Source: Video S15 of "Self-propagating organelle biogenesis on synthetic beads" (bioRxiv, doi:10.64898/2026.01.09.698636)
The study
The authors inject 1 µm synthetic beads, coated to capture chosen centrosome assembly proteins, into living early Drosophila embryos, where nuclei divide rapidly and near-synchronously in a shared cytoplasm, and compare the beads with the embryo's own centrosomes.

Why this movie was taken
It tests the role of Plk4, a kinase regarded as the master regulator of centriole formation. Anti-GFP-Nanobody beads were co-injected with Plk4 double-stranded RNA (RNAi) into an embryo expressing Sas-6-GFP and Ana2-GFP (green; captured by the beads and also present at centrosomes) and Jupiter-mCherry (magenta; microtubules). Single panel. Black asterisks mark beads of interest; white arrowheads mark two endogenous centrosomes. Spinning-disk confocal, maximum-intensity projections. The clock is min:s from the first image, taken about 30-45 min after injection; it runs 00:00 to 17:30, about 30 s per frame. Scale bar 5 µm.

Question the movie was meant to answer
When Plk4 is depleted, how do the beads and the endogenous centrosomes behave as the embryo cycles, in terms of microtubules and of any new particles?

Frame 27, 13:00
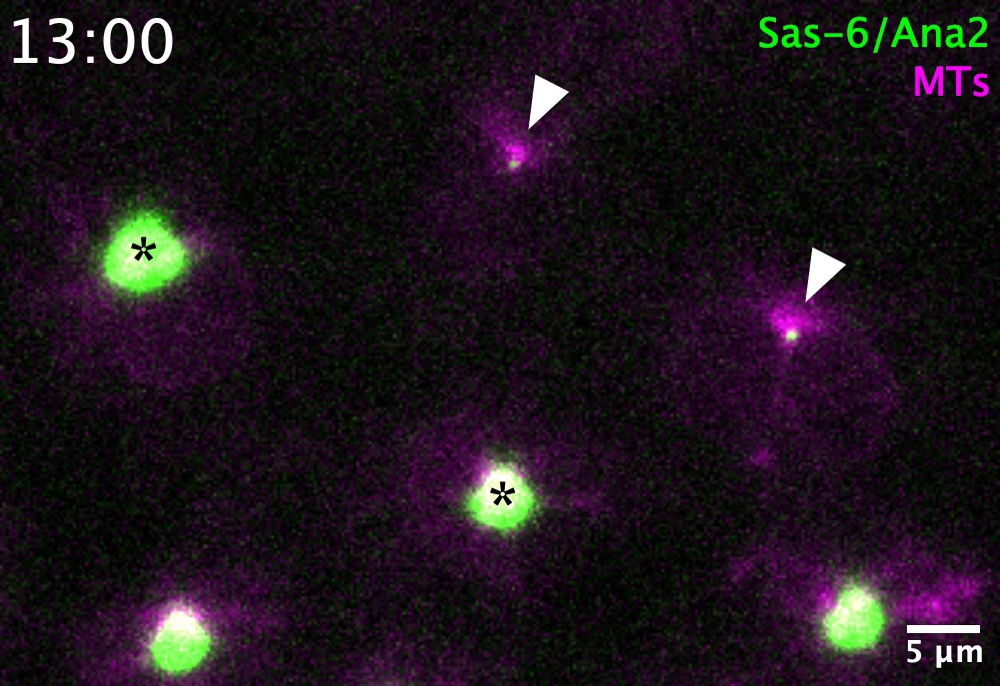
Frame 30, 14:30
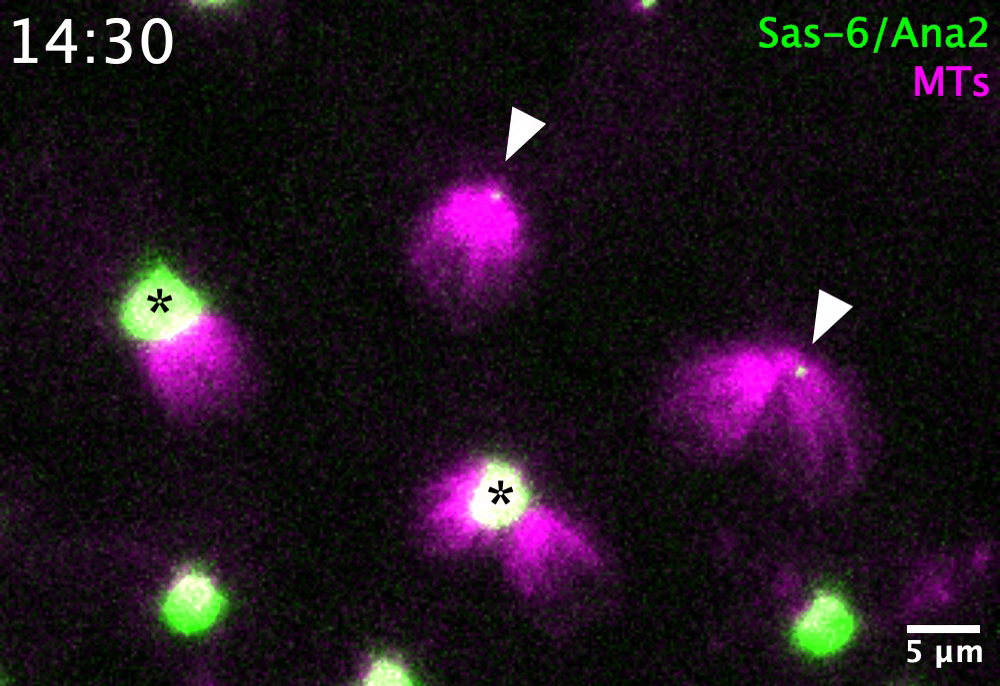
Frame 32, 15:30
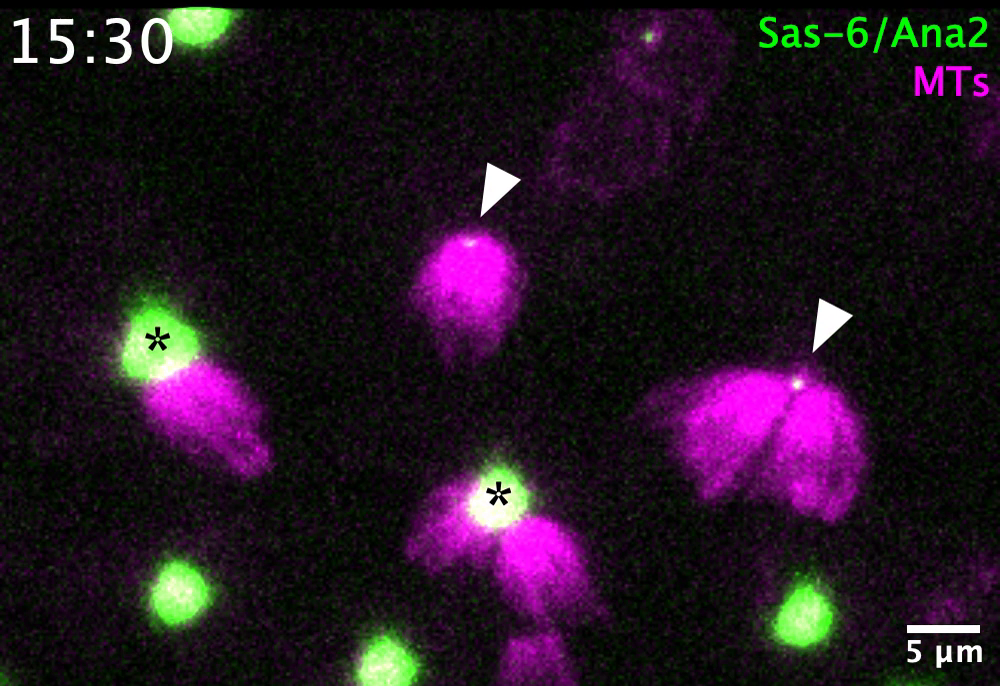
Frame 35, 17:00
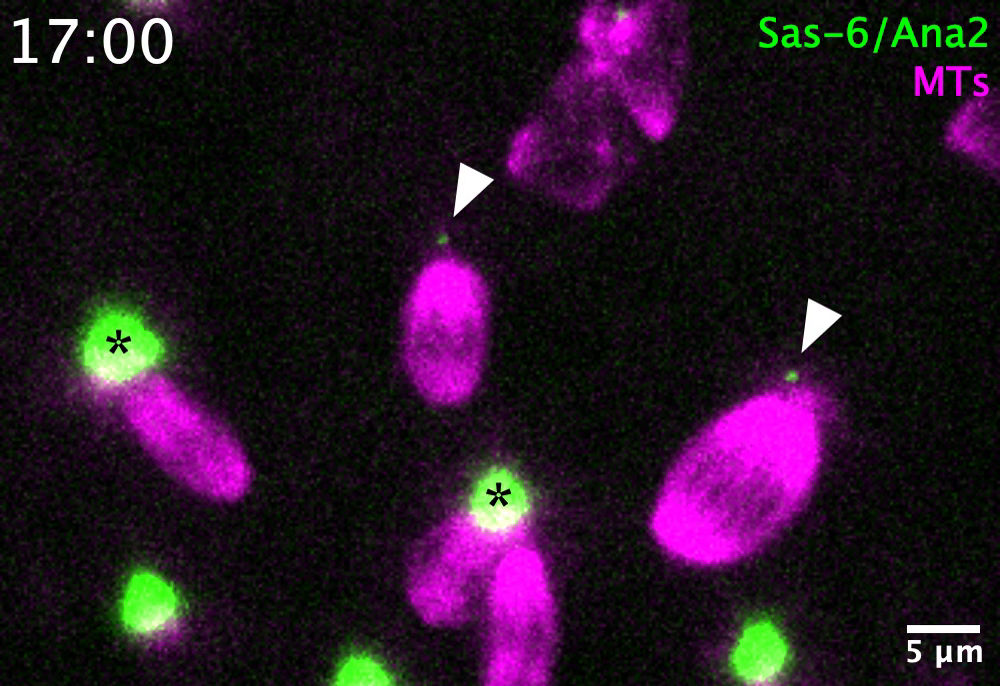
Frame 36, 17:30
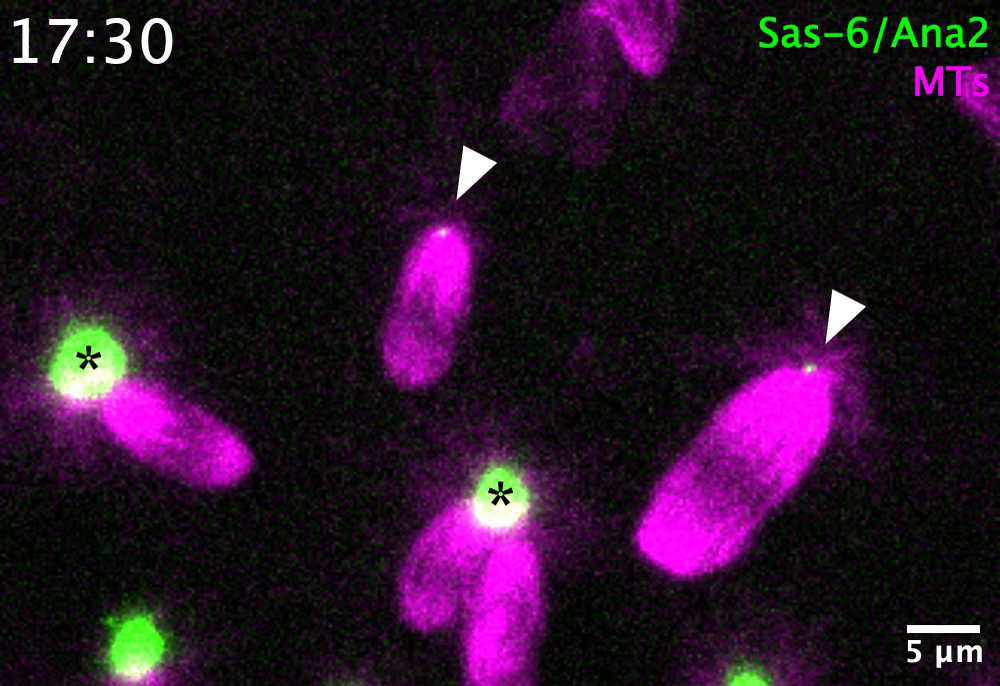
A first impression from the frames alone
Two fans sharing one centrosome close their cleft and fuse into one oversized bipolar spindle. Seen: two rounded domains flank one dot (frames 27-29), each fills with a fan (30-32), the cleft closes (33-34), and one broad spindle with a dim equator then lengthens (35-36). It is much wider and longer than the upper centrosome's spindle. Inference: two chromosome sets probably join one spindle, giving a direct route from failed duplication to tetraploid or mis-segregating nuclei.

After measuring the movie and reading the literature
Two half-spindles on one centrosome merge into one
In one fly embryo whose centrosomes can no longer duplicate, two separate microtubule fans growing from a single centrosome were seen, once, to close up into one oversized two-ended spindle; whether two nuclei were involved was not tested.

This embryo has lost Plk4, so centrosomes do not duplicate and each spindle starts with one centrosome or none. The claim that two chromosome sets join one spindle cannot be tested here: there is no DNA marker, and the movie ends before daughters form. What can be tested is the microtubule event, and it occurs once, at one centrosome in one embryo.

That event is real. A two-lobed haze surrounds the green dot before mitosis. Two fans then grow from the dot. The cleft between them keeps a depth of about 0.6 at 4.5 µm from the dot in frames 30-32, then falls to 0.33 and 0.20 in unsaturated pixels. One compact spindle follows, with a single dim interzone in frame 36. It is 2.2-2.6 times the area of the upper spindle, but the upper spindle had itself shrunk since the previous cycle; against its own predecessor the gain is 1.5-2 times.

I think it most likely, at about 0.7, that two nuclei shared the centrosome and their arrays fused side by side. One measurement goes against this: the haze could not be split into two nuclei and gave one basin, as a single large lobed nucleus would. Against that rival, the preceding spindle was of ordinary size and elongated with a midzone remnant. Two parallel spindles overlapping in projection are not excluded.

The middle bead also carries two fans, which by eye stay two spindles. It is a weak comparison: the fans touch, a threshold joins them, and one meets a further array at the edge of the field. I therefore do not claim that organiser size decides the outcome.

The other four movies opened are not Plk4-RNAi movies, so repetition cannot be judged.

The source paper gives the setting: its caption says the actomyosin network that keeps nuclei and spindles apart is disorganised, and that one bead forms the pole of two spindles. Figure 5A stops at 11:30, before the event. The fused spindle at the endogenous centrosome was not found in what I read.

The kind of event is known. In bovine zygotes two arrays merge into one broad spindle, sometimes with no centrosome at one pole. In maternal-haploid fly embryos chromosome sets fuse in mitosis, including diploid to tetraploid, and fused neighbouring spindles follow many actin defects. What remains is one live example with both fans rooted in a single endogenous centrosome. A histone marker and more events are needed before cause or consequence is claimed.

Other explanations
1. One lobed or already polyploid nucleus (about 0.2). For: the unsplit haze; doubled size fits equally well. Against: the preceding spindle was ordinary in size (45-55 µm², frames 13-14) and elongated with a midzone remnant left behind in frames 15-18; the cleft reaches nearly to the dot. The excluding test, a histone label, cannot be run.
2. Two parallel spindles aligned or overlapping in projection, keeping chromosome sets apart (about 0.1 alone). For: maximum projection, no DNA label; bovine dual spindles look fused at metaphase. Against: compact outline, one axial trough, no central gap in frame 36.
3. Clipping hides the cleft: true in frame 35 but not in frames 33-34.
Origin of two nuclei (sisters, or one from a neighbour) is unresolved; nuclei could not be followed in frames 18-25.

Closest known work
Nearest, PMC8563290 (opened, passages): bovine zygotes; two arrays, the second often initially monopolar, become bipolar, align and merge into a fused spindle with broad poles, in some cases with no centrosome at one pole. Differs: parental pronuclei in a mammal, no Plk4 loss.
PMC5374399 (opened, passages): maternal-haploid Drosophila embryos; chromosome sets fuse in metaphase or anaphase, including diploid to tetraploid; its discussion cites nuclear fusion in Centrosomin-deficient embryos. It has the histone evidence missing here. Differs: cause, no shared single centrosome described in the passages read.
PMC10153138 (opened, passages): fused neighbouring spindles in Btsz RNAi, and cites many actin-regulator conditions. Differs: centrosome duplication not the target.
PMC9910410 (opened, passages): D. ananassae; two spindles share one aster in tandem. Differs: the distal poles stay apart.
PMC1971134 (opened, passages): embryos lacking DSas-4 arrest early, usually with anastral spindles; no fusion in the passages read.
Left as new: one live example in which both fans root in one endogenous centrosome after Plk4 RNAi.

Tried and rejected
Watershed split of the haze: one basin for the lower object and over-splitting of the upper one in frame 29, so nuclear sizes are not claimed; counts mildly against two nuclei. First magenta threshold merged spindle with arrowhead; replaced by a masked red-channel measure. Dark-hole tracking of interphase nuclei gave no parentage. Integrated intensity (2.4-2.9x the upper spindle, frames 34-36) not relied on because of clipping. The mask did not keep the middle bead's two fans apart except in frame 33. Spindles on the left bead were not measured.

